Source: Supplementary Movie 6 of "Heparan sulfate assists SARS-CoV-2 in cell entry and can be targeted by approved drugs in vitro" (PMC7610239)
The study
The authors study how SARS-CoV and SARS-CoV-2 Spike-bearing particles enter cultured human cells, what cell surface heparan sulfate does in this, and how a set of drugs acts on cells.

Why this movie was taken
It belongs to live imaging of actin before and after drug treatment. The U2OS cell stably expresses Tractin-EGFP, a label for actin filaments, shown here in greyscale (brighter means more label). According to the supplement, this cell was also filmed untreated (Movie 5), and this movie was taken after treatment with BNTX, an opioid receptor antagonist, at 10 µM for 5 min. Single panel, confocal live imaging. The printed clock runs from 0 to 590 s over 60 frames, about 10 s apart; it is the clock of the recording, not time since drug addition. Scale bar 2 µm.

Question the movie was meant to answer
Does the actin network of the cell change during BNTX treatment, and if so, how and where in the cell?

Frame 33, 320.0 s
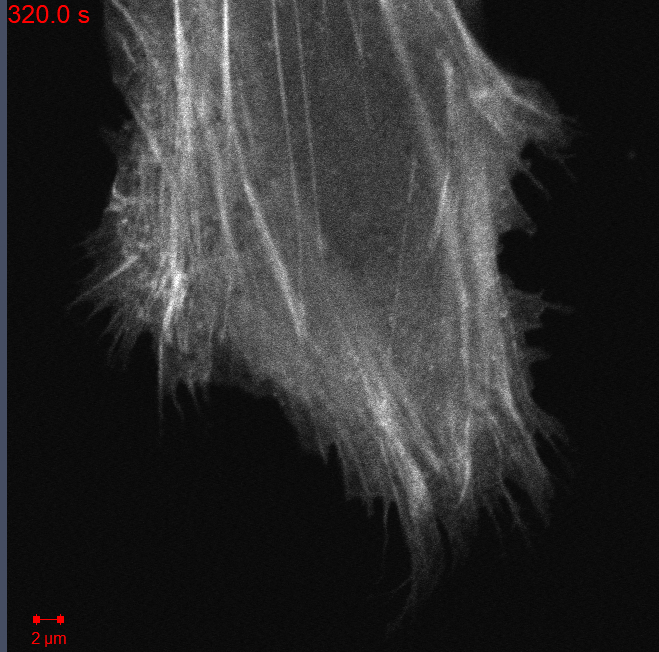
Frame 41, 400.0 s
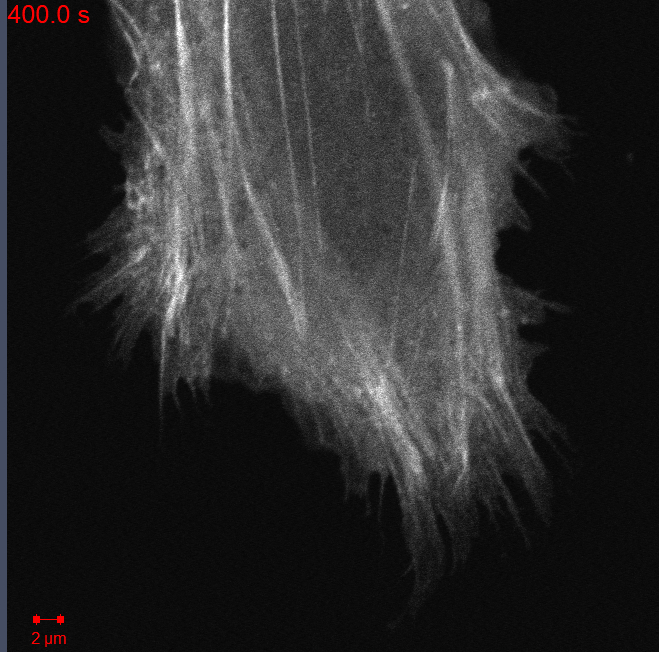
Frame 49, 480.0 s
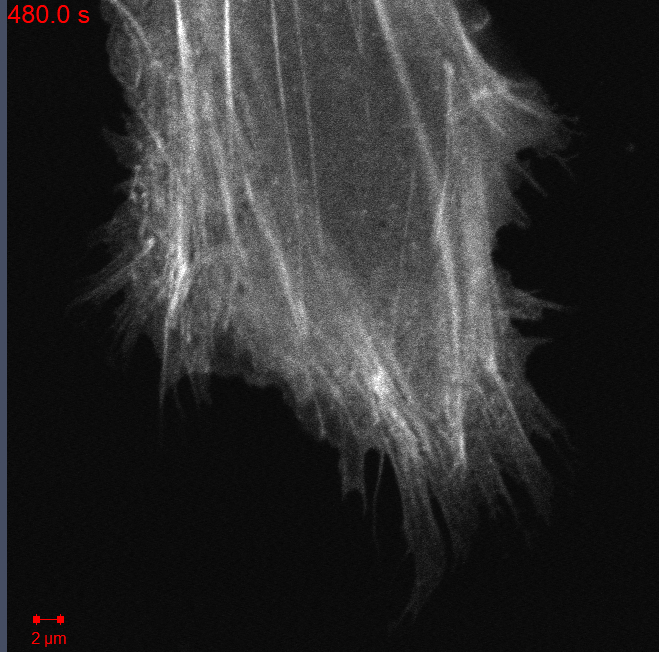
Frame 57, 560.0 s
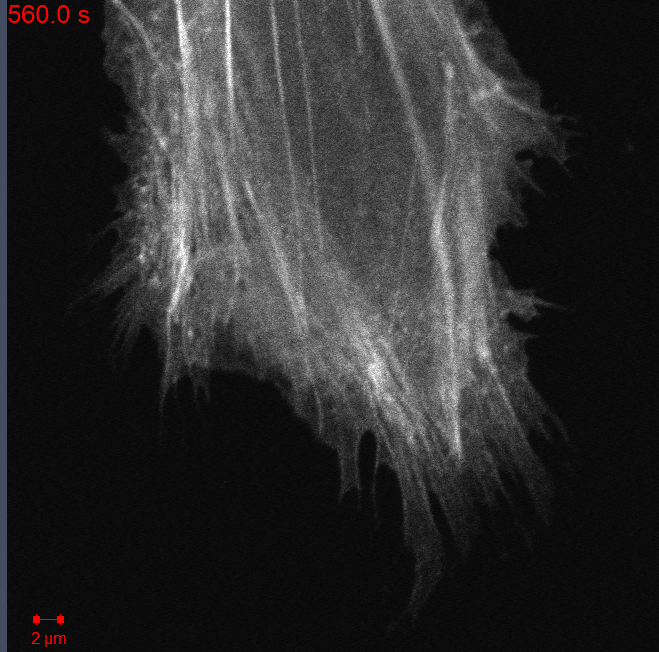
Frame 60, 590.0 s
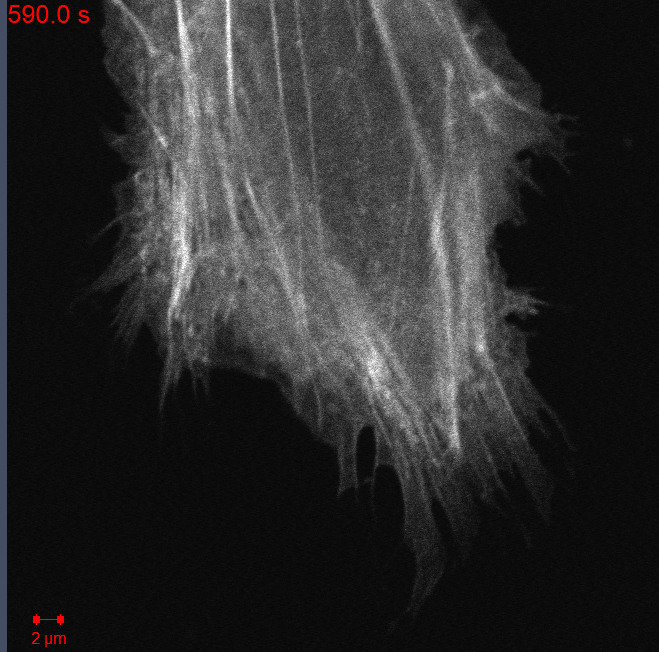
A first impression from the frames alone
A compact actin patch forms inside the thick bundle and acts like a collecting point. Seen: from about 320 s label gathers in a compact patch along the thick bundle, brightest around 450-480 s. The outer bundle dims and splits into fine strands. Late in the movie the patch moves less than the hooked bundle and dims slightly. Inference: actin may be pulled in from the tail side and compacted or disassembled there, a local contraction centre along a fibre. Alternatives are overlap of several fibres in projection or local thickening of the cell. The notes mention the patch but do not explain why it forms there, away from the bundle's visible end.

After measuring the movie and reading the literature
Actin patch forms as a retracting fibre shortens
In one drug-treated cell, a thick actin fibre is pulled inward and its inner-to-middle stretch shortens to less than half its length while its actin becomes denser and a bright patch appears on it; the patch moves inward with the fibre, and whether extra actin also joins it cannot be told.

Three tests this claim needs cannot be run: there is no z-stack, no myosin label and no second BNTX movie. A fourth, whether the actin is conserved, was run and is indecisive. Everything below concerns one patch, on one bundle, in one cell.

A thick actin bundle runs to the cell's tail. The first reader saw a compact patch form within its inner part from about 320 s and proposed a collecting point. The patch is real. From about frames 29-33 it stands out, and its intensity relative to the bundle on either side rises from 1.07 to about 1.29. It is not fixed: it travels about 4.9 µm inward between frames 25 and 60. Its late dimming disappears after local background subtraction (14).

I straightened the bundle and followed its texture. Everything moves inward, slowly at the cell-body end and fast at the tail (13, 18). One inner-to-middle segment shortens from 8.3 to 3.3-3.7 µm in 6 of 6 tracker settings, and its density above the flanks rises 1.8-2.9 times in 24 of 24 settings (40). That fits compaction of actin already present. But total label ends anywhere from 0.76 to 1.29 of the start depending on background (40), and raw band label falls to 0.56 (18), so neither loss nor modest recruitment is excluded. The inner part gained label and the outer part lost it (24). Nothing moves from the cell body towards the patch, which argues against a centre collecting from both sides; a one-sided local sink is beyond the tracker, which blurs sharp compaction in a synthetic test (24).

In the untreated recording of this cell no patch forms, and in 260 s the segment shortens 7% with density unchanged, against 24% and 1.30 times in the first 260 s of the treated movie (9, 40). Mild shortening in mid-bundle is present untreated, so BNTX as the cause is untested. The neighbouring bundle also shortens, 2 of 2, but its label could not be measured (40). Haze and nucleus brighten about 20% (14), so thickening, focus or fibre overlap may contribute.

The paper marks this bundle as retracting in Fig. 4g, where the 6' and 8' panels contain the patch without comment (17, 22). It also reports actin-positive aggregates with BNTX (16, 25). The nearest paper opened describes cytochalasin B turning stress fibres into patches (36). What is left as new is small: one measured example of a patch appearing while its bundle shortens. A link to the later aggregates is possible but untested, and bright spots on fibres also occur in the 60-min sunitinib movies (20, 26).

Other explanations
1. Local contraction centre that collects actin (about 15%). For: inner part gains label (1.33) and densifies most (2.9 times; 24); some background choices give a net gain up to 1.29 (40). Against: no material moves towards the patch from the cell-body side (13, 18) and the patch itself moves. The tracker cannot resolve a sharply local sink (24), so a one-sided, moving compaction zone is not excluded.

2. Fibre overlap, fold, local thickening or focus as main cause (about 18%). For: haze and nucleus brighten about 20% (14), the cell retracts, strands cross at the patch (12). Against: contrast above the flanks rises in all 24 settings (40). No z-stack, so not excluded.

3. New actin assembly or a drug-induced aggregate independent of shortening (about 7%). For: the paper reports actin-positive aggregates with BNTX (16, 25), and net gain is not excluded (40). Against: most background choices give little or no gain (40). Bright spots on fibres also occur in both 60-min sunitinib movies (20, 26), so such spots are not specific to BNTX.

4. Drift or display scaling (below 1%). Against: early drift is 2 px or less, later inner-region shift about 4 px or less, and the left bundle keeps its brightness (2, 14).

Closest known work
Nearest opened: PMC4847871 (36). Cytochalasin B turns stress fibres into actin patches within 30 min in chick fibroblasts, and it cites Verkhovsky et al. 1997 (not opened) for patches whose barbed ends converge on a myosin II core. Same: an actin-disrupting drug and compact patches from bundles. Differs: many scattered patches, another drug, no tracking of one bundle in the passages read. Left as new: only a measured example, in one cell, of a patch appearing on a bundle while that bundle shortens under BNTX.

PMC7610239 (source; 16, 17, 22, 23, 25): same bundle shown retracting and aggregates reported; patch not described.

PMC3312244 (review, passages opened, 39): contraction of stress fibres retracts the trailing edge; no patch in the passages read.

PMC12642665 (preprint, passages opened, 37): edge retraction pulls on adhesions and relaxes the attached fibre; related geometry, no patch in the passages read.

PMC7179212 (passages opened, 38): BNTX traps thiols; a possible non-opioid route, not tested on actin there.

PMC4714978 (search abstract only, 29): contractile bundle formation under tension.

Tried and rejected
- 'Actin is conserved, no net recruitment' (my first draft) withdrawn: label depends on background, 0.76-1.29 (40), and raw band label falls to 0.56 (18).
- 'The right-hand bundle brightens at its inner part' (first draft) withdrawn: the brightest point jumped from y=450 to y=401 between frames 41 and 49 (24), and its label could not be measured (40). Its shortening stands.
- No patch speed before frame 25, because the peak finder jumped from the old bright segment to the later patch (14).
- Late-dimming claim rejected after flank subtraction (14).
- A sharply local sink could not be tested, because the tracker blurs it (24).
- The other movies (19, 20, 21, 26): no inward-retracting tail bundle in the frames viewed, but bright spots on fibres in both 60-min sunitinib movies (20, 26).
- Searches on cut or isolated stress fibres gave no direct match (27, 29, 31, 32, 35).

